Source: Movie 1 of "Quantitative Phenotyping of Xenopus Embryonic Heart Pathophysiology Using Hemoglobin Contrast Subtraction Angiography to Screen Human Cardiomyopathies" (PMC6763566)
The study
The authors image the hearts of Xenopus tropicalis tadpoles, using the light absorption of haemoglobin as a natural contrast for blood, to measure heart function after knockdown of the sarcomere gene myh6 or exposure to ethanol.

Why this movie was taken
It illustrates the alternative, angiography with an injected dye. A tadpole (about stage 44-45; no gene or drug treatment is mentioned) is held in 1% agar, and Brilliant Blue FCF is injected into the cardinal vein ("cardinal tail vein" in the caption) with a pico-injector. The dye is the only added contrast; there is no fluorescent marker. Single panel, filmed with a grayscale camera, so the dye's blue colour is not seen, only changes in brightness. The opening frame is labelled "Dye Injection". The mounting method describes the ventral side facing the camera. Frame rate, playback speed and scale are not given; many frames are duplicates.

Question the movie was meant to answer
After injection into a vein, where does the dye go in the tadpole, and in what order does it appear in different places?

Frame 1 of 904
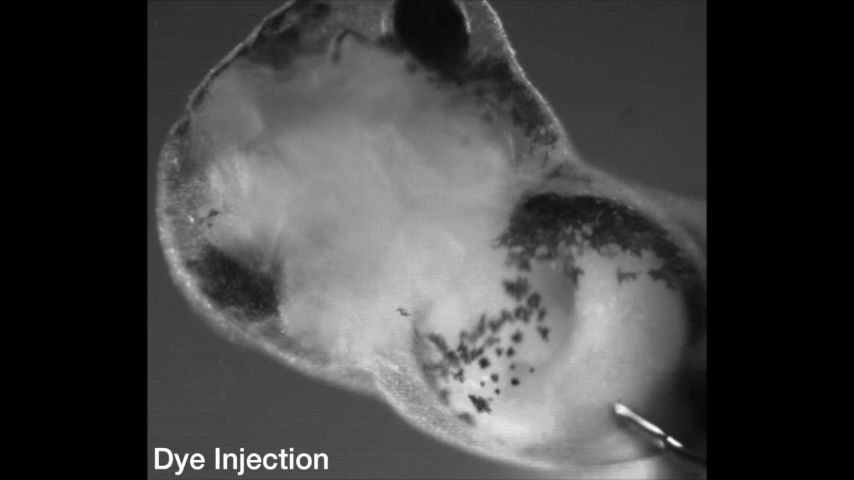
The system is the closed circulation of a living tadpole, seen mainly from its belly side, with the head and its two dark eye regions at one end and the rounded, gut-filled abdomen at the other. The heart normally lies in the ventral midline between them, probably in the pale tissue just headward of the scattered melanophores. In Xenopus, venous blood collects in the sinus venosus and passes through the atria into a single ventricle. The ventricle ejects it through the outflow tract into paired aortic arches, which supply the gills, head and dorsal aorta, and cardinal and other veins return it to the heart.

Brilliant Blue injected into a cardinal vein should therefore act as a tracer: by absorbing light it darkens whatever blood carries it, and the order of darkening tests this route.

At this moment the circulation appears undyed. The needle tip sits at the flank of the abdomen, yet no dark stream leads from it, and the presumed heart region remains as pale as its surroundings. The existing dark areas are best explained by pigment: the eyes, the sheet along the abdominal wall and star-shaped melanophores over its front. Haemoglobin alone outlines no clear chamber here, and a single frame cannot show whether the heart is beating.

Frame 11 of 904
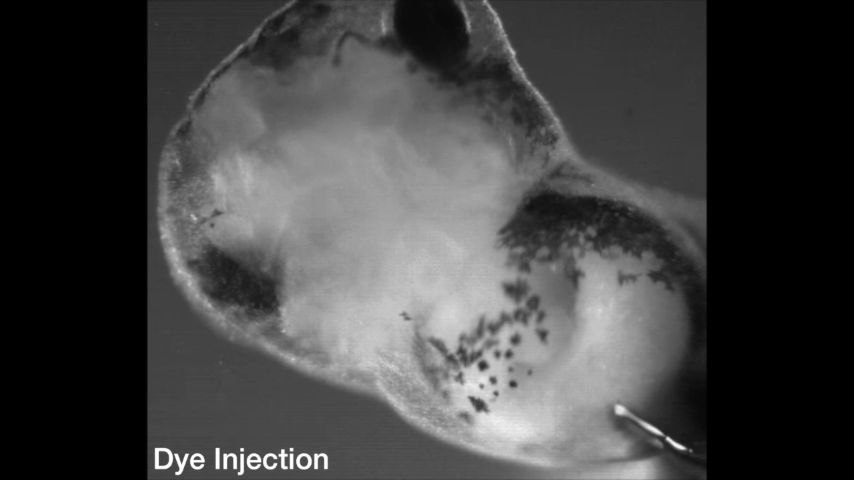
The dye has still not recognisably entered the circulation. No dark stream leaves the needle tip, and neither the presumed heart region nor any vessel toward the head has darkened. The grey crescent between the melanophore patch and the pale gut was there from the start, so it is more likely a shadowed gap or organ behind the body wall than arriving dye.

The soft ventral tissue does shift: the belly melanophores slide mainly sideways, toward the needle-side flank, with only a slight headward part, and the isolated melanophore in front of them moves about twice as far, toward the abdomen. The shift is quickest at first and then slows, as tissue settling around the needle or a slow body-wall or throat contraction would do. No back-and-forth cycle is evident, so heart rhythm still cannot be read.

On the flank opposite the needle, the headward margin of the pigment sheet sharpens into a short dark line. Because the wall moves at the same time, this could be pigment turning edge-on, or the first dye in a vein beneath it; nothing leads on from it. I treat this interval as a baseline with that one doubt.

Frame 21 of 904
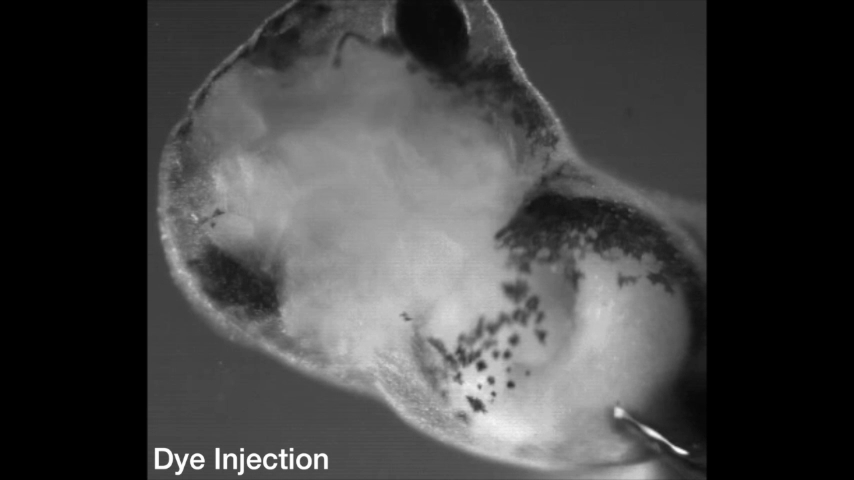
The circulation still carries no dye that can be recognised. The heart region and the tissue toward the head are as pale as before, and no dark track runs through the flank from the needle. A tiny dark point just beyond the bright needle tip was already faintly present in the opening frame, so it is better explained by dimpled or pigmented skin, or by the glass tip, than by a first trace of dye. The sharpened dark margin of the pigment sheet on the opposite flank remains blunt-ended and feeds no visible vessel.

The belly melanophores creep slightly headward, while the isolated melanophore in front of them now holds its place. The needle tip itself shifts sideways by a similar small distance, so passive displacement of the soft abdomen by the needle is probably the better explanation, rather than throat muscle activity. A one-way creep still gives no evidence of heartbeat.

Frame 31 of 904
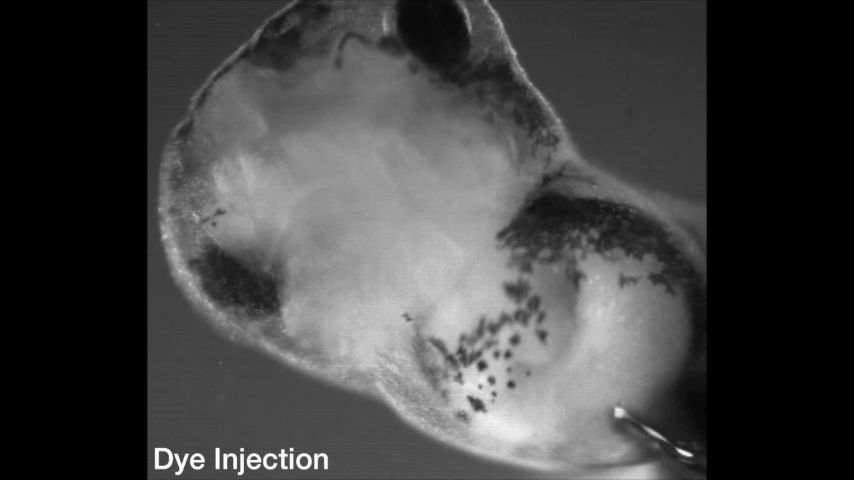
The circulation still shows no recognisable dye. The tissue around the needle, the flank, the presumed heart region and the head keep their earlier brightness, and the tiny dark point at the needle tip has neither grown nor spread along a vessel. That favours a fixed feature of the glass or skin over leaking dye.

The abdominal wall has reversed its movement. Its headward creep ends early in the interval, then the pigment sheet and belly melanophores drift slightly tailward, with the isolated melanophore in front shifting a little the same way while the needle tip holds still. This weakens my earlier reading of one-way displacement by the needle. Elastic recoil could explain it, but so could slow throat or body-wall muscle movement, or motion passed on from the heart. One small reversal, without a known frame rate or a chamber seen contracting, cannot identify a heartbeat. The undyed baseline therefore continues.

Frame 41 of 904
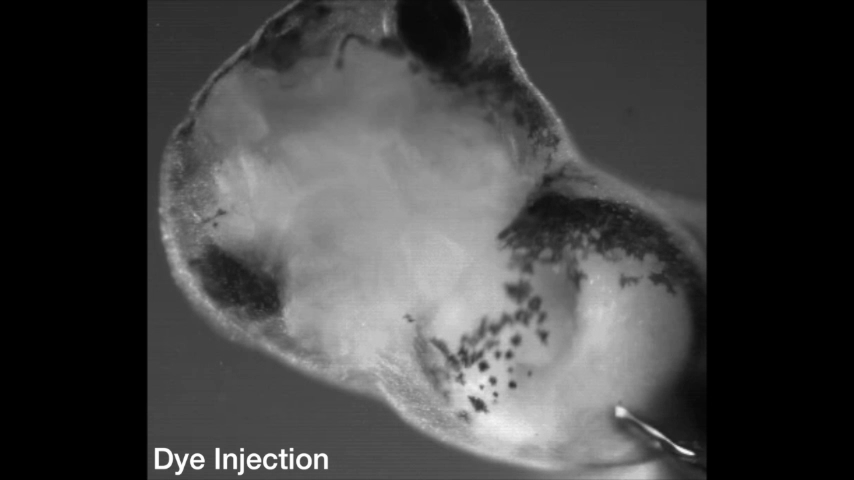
The circulation is still undyed. No darkened vessel leaves the needle tip, and the heart region and the head keep their baseline brightness, so the injected bolus has probably not yet been released.

The belly wall continues its small tailward drift, steady rather than pulsed. The melanophores and the isolated one in front of them move together while the eyes stay fixed, and this time the needle tip seems to shift slightly the same way. Needle and skin may therefore be mechanically coupled, through either a small adjustment of the needle or relaxing tissue carrying it along.

In the ventral midline just headward of the melanophores, where the heart should lie, a faint pale outline changes from rounded to broader and more angular. It could be the ventricle or pericardium changing shape beneath the translucent skin, but stretched overlying tissue could look the same. Without a repeated cycle, I would not call it a heartbeat, only the best place to watch for dye.

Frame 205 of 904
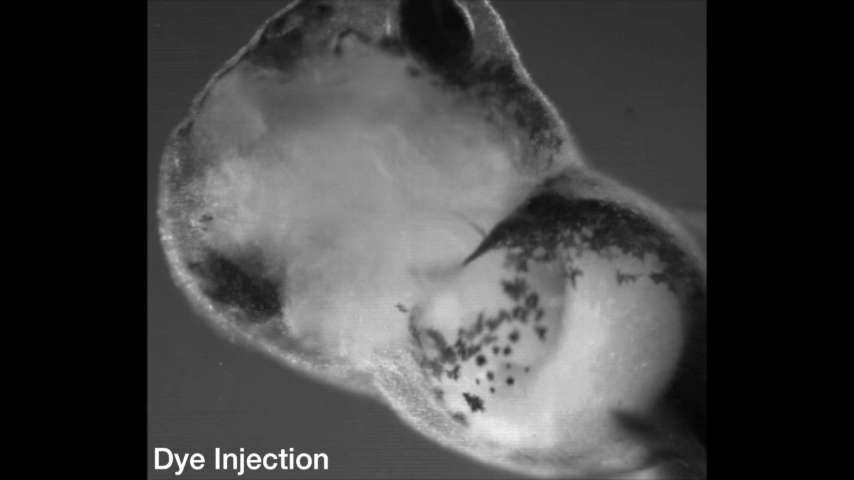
Dyed blood has now entered a large vein and is reaching the inflow of the heart. It first becomes clear at about frames 65 to 70, on the flank opposite the needle, where the dark line along the pigment sheet's margin deepens. From its tip a fine vessel then darkens outward toward the head, lengthening until about frame 105 while the main channel has not yet advanced. If this is a tributary that normally drains into the vein, the dye is moving backward in it, probably driven by injection pressure.

From about frame 111 the main channel pushes on toward the ventral midline, and the fine vessel shortens and pales as if flow were washing it out. The channel fits a common cardinal vein on its way to the sinus venosus. From about frame 150 its blurred inner end darkens and clears again, as dye diluting in a pulsating inflow would, and by the end of the interval a faint smear crosses the midline.

No chamber has clearly filled, and the head tissue shows no darkening. The bright needle tip disappears only after about frame 113, so the dye was in the vein before the needle or focus shifted.

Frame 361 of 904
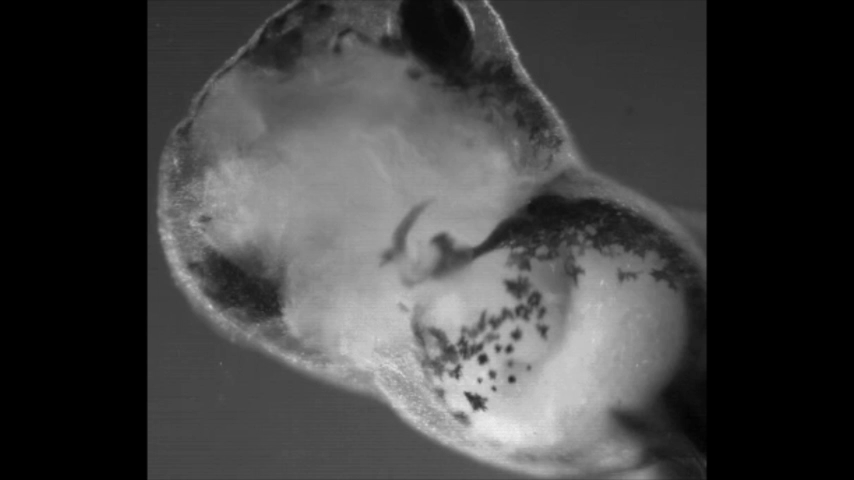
The heart has pumped its first dyed blood right through, from inflow to arteries. Dye crosses the midline and pools as a soft, blurred patch on the far side from about frame 207 to 247, which is probably the atrium, lying deeper. It then shifts within about ten frames into a sharper, hooked dark band nearer the vein, probably the ventricle, filled by atrial contraction. After a short hold, that band pales from about frame 277 as a dark cup forms headward of it and closes into a bean: probably the outflow tract receiving the ventricle's output. This in turn empties from about frame 311, and arteries darken on both sides at once, a long crescent opposite the needle and a short stub on the needle side.

The same sequence begins again about 84 frames after the first, with a grey patch shifting into the hooked band, which is dark at the end of the interval while the outflow tract is only a pale outline. In another tadpole of this study, haemoglobin shows the same arrangement, with the outflow loop lying over the atrium and the ventricle beside them.

Calling the hooked band atrium and the cup ventricle is a weaker alternative, because the earlier patch passed into the band without darkening any artery. The fine headward vessel has faded, and general head tissue has not darkened.

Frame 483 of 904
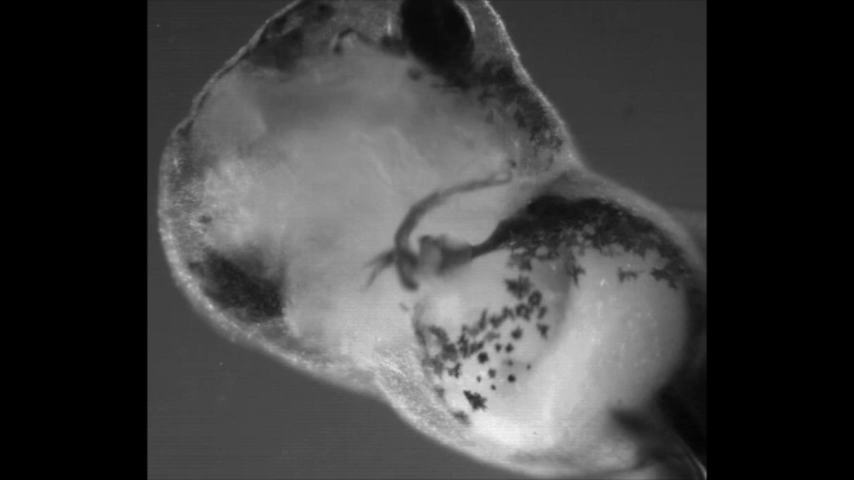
The heart is now pumping dyed blood along an artery in steps, one per beat. The vessel opposite the needle roughly doubles its dyed length when the outflow tract empties at about frames 395 to 415, and gains its small terminal hook near the next emptying. Because the dye front moves outward from the heart, an aortic arch is much likelier than a vein; the hook probably marks its turn into the gill region or deeper tissue.

Two beats show the chambers in order. The ventricle stands as a dark knob beside the venous inflow, then pales as blood leaves along its tailward edge. The outflow tract darkens as a cup and then as a ring, about 24 frames after the ventricle filled. The ring then narrows and pales while the arch advances, and a grey patch reappears between the two, probably the atrium refilling. The ring's pale centre could be undyed blood kept apart by a fold; X. tropicalis has a spiral valve in the outflow tract by stage 42 (PMC2786259).

Arches on the needle side advance as well, but only as short, fainter forks. Streams kept apart in the heart could explain this, but so could tilt, depth or unequal resistance. The head still shows no general darkening.

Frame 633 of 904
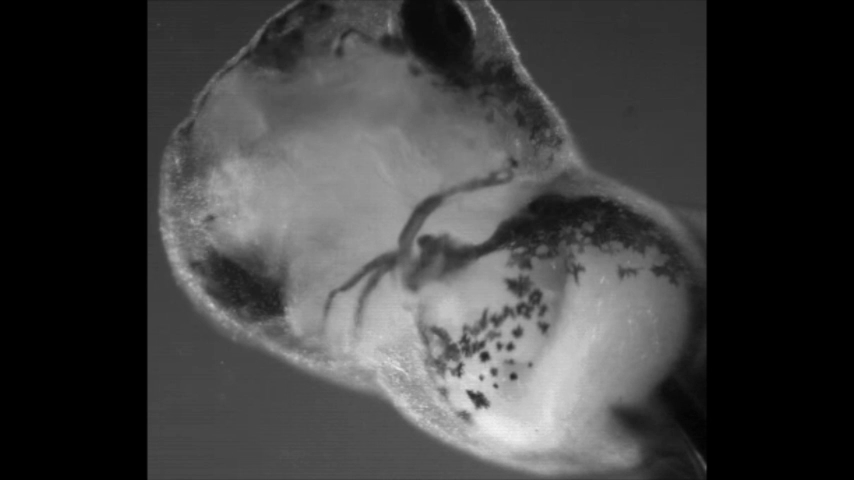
The heart now supplies dyed blood to arteries well out on both sides of the tadpole. The forks on the needle side lengthen in a jump when the outflow tract empties, at about frames 585 to 600, and then creep on into two continuous branches curving toward that flank. The nearby melanophores barely moved, so filling explains this better than tilt or depth. These are probably two aortic arches of one side; the opposite vessel also divides near its far end, so it may be overlapping arches rather than one.

One more full beat passes. The ventricle fills at about frame 523, some 102 frames after the previous filling instead of 84. The outflow tract darkens about 22 frames later, becomes a nearly closed dark ring, then pales to grey as the needle-side arches advance. The later filling on this side fits blood streams that stay partly separate, though unequal flow resistance could also delay it.

The arches stay dark throughout the beat, and fine side twigs show only for a moment at ejection. The venous channel is still dark, so dyed blood is probably still entering the heart. The head tissue shows no general darkening, so delivery beyond the arches remains unproven.

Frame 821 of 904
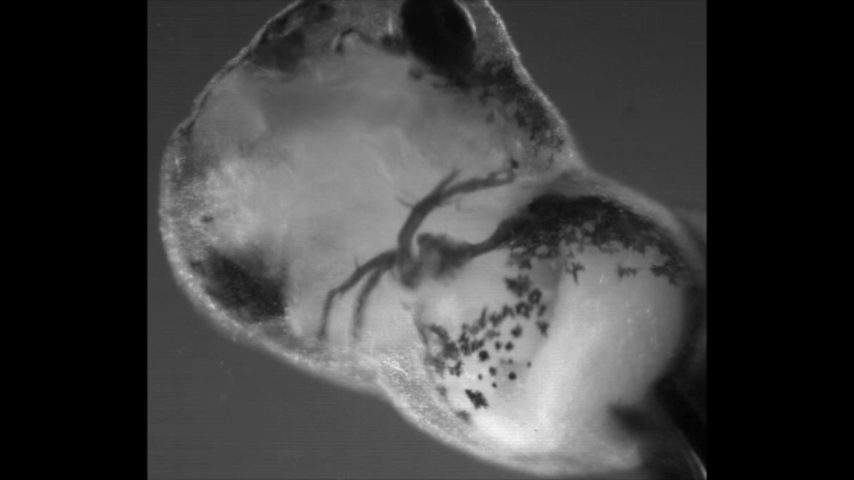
Each ejection now pushes dye into smaller branches of the arches. A headward branch off the large arch opposite the needle and short side twigs on both sides appear as the outflow tract empties at about frame 695, fade before the next ejection, and return darker at about frame 813. They had flashed up weakly at an earlier ejection, so they are existing vessels filled in pulses rather than a new arterial set. The branch may be another arch or a carotid branch, and the twigs small throat arteries. Slight swinging of the arch with each pulse may add to the effect.

The ventricle, with a frayed lower margin that suggests trabeculae, fills at about frames 637 and 751. The interval is now about 114 frames, yet the outflow tract still darkens only about 20 frames after the ventricle. The slower beat therefore lengthens the pause before refilling rather than the step from ventricle to outflow tract.

The outflow tract fills from a cup into a compact oval that is darker and more uniform than before, so incoming blood probably carries more dye. The needle-side arches are also darker, narrowing the earlier imbalance. The head tissue shows no general darkening, so capillary delivery and venous return from it remain unproven.

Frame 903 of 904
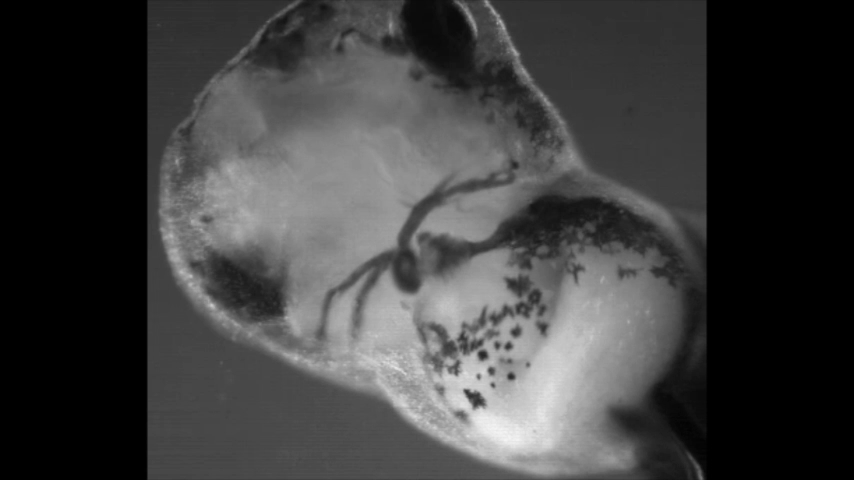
The heart is still pumping dyed blood at the end of the movie, and one last beat shows its chambers in sequence. The grey atrial patch gives way to a dark, frayed ventricle at about frame 863. From about frame 883 the ventricle pales as the outflow tract darkens quickly from its tailward edge, forming a cup and finally a closed oval with a paler centre. The paler centre may be less-dyed blood, or a fold or valve that keeps two streams apart.

The large arches on both sides remain dark through the beat. The headward branch stays filled for most of the interval, much longer than after the previous ejection, and is only about half as distinct when the movie ends; the fine twigs fade sooner. Their weakening fits the pause between pulses, because the outflow tract has refilled but not yet emptied again.

Overall, the visible order is vein, inflow, atrium, ventricle, outflow tract, then arches. The first dye enters arches on both sides in the same ejection, but advances faster on the side opposite the needle. General head perfusion and venous return from the head remain undemonstrated.

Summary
The tadpole's closed circulation returns venous blood to a beating heart, which ejects it into paired arches, and Brilliant Blue traces that route. No clear dye is seen through frame 41. At about frames 65 to 70 a vein on the flank opposite the needle darkens, and a fine vessel fills outward from it toward the head until about 105. The main channel, probably a common cardinal vein, advances toward the midline from about 111 and its inner end smears from about 150. Dye pools in the probable atrium from about 207 to 247, fills the probable ventricle by 263, moves into the outflow tract from 277 and enters arches on both sides by about 317 to 327. Each later ejection pushes the dye further: opposite the needle it reaches the flank by about 480, while the needle-side arches extend mainly at about 590 and later. Small branches flash up with ejection, longer each time. The vein and main arches stay dark at the end.

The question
The movie answers this partly. Dye goes from a large vein, with a side path into a fine headward vessel, to inflow, atrium, ventricle, outflow tract and aortic arches. The step order is visible in the first dyed beat (frames 207 to 327) and repeats in later beats. The chamber names are inferred from this order and from the matching layout in the study's haemoglobin movie of another tadpole; no chamber is labelled here. Entry at the needle itself is not resolved. General head darkening, gill capillary passage and venous return from the head are not shown. Times in seconds cannot be given.

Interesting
First, the heart slows. Ventricular fillings are 84, 84, 102, 114, 114 and 112 frames apart. The delay from ventricle to outflow tract stays at 20 to 24 frames, while the wait from outflow emptying to the next filling grows from about 24 to about 50. A separate small body movement keeps a period of about 42 frames, so a change in playback speed is unlikely. I am confident of the slowing in frames, but its cause (volume load, dye, cooling or handling) is a guess. Saline-injected and uninjected controls would test it.

Second, the fine headward vessel filled away from the vein before the main channel advanced, then cleared. I am fairly confident that it is dye; injection pressure driving it backward into a tributary is probable. Tracking blood cells while varying injection pressure would test it.

Third, dye entered both sides in the same ejection, but advanced much further per beat opposite the needle. The outflow tract of X. tropicalis has a spiral valve by stage 42 (PMC2786259), and in adult X. laevis most blood from the systemic veins leaves by the pulmonary path (PMC13570341), so streams can stay partly separate. That is a sorting by arch type, however, and does not by itself explain a left-right difference; resistance or depth may differ. I am confident of the asymmetry, but the cause is a guess. Injecting the other side and imaging the flow in three dimensions would test it.

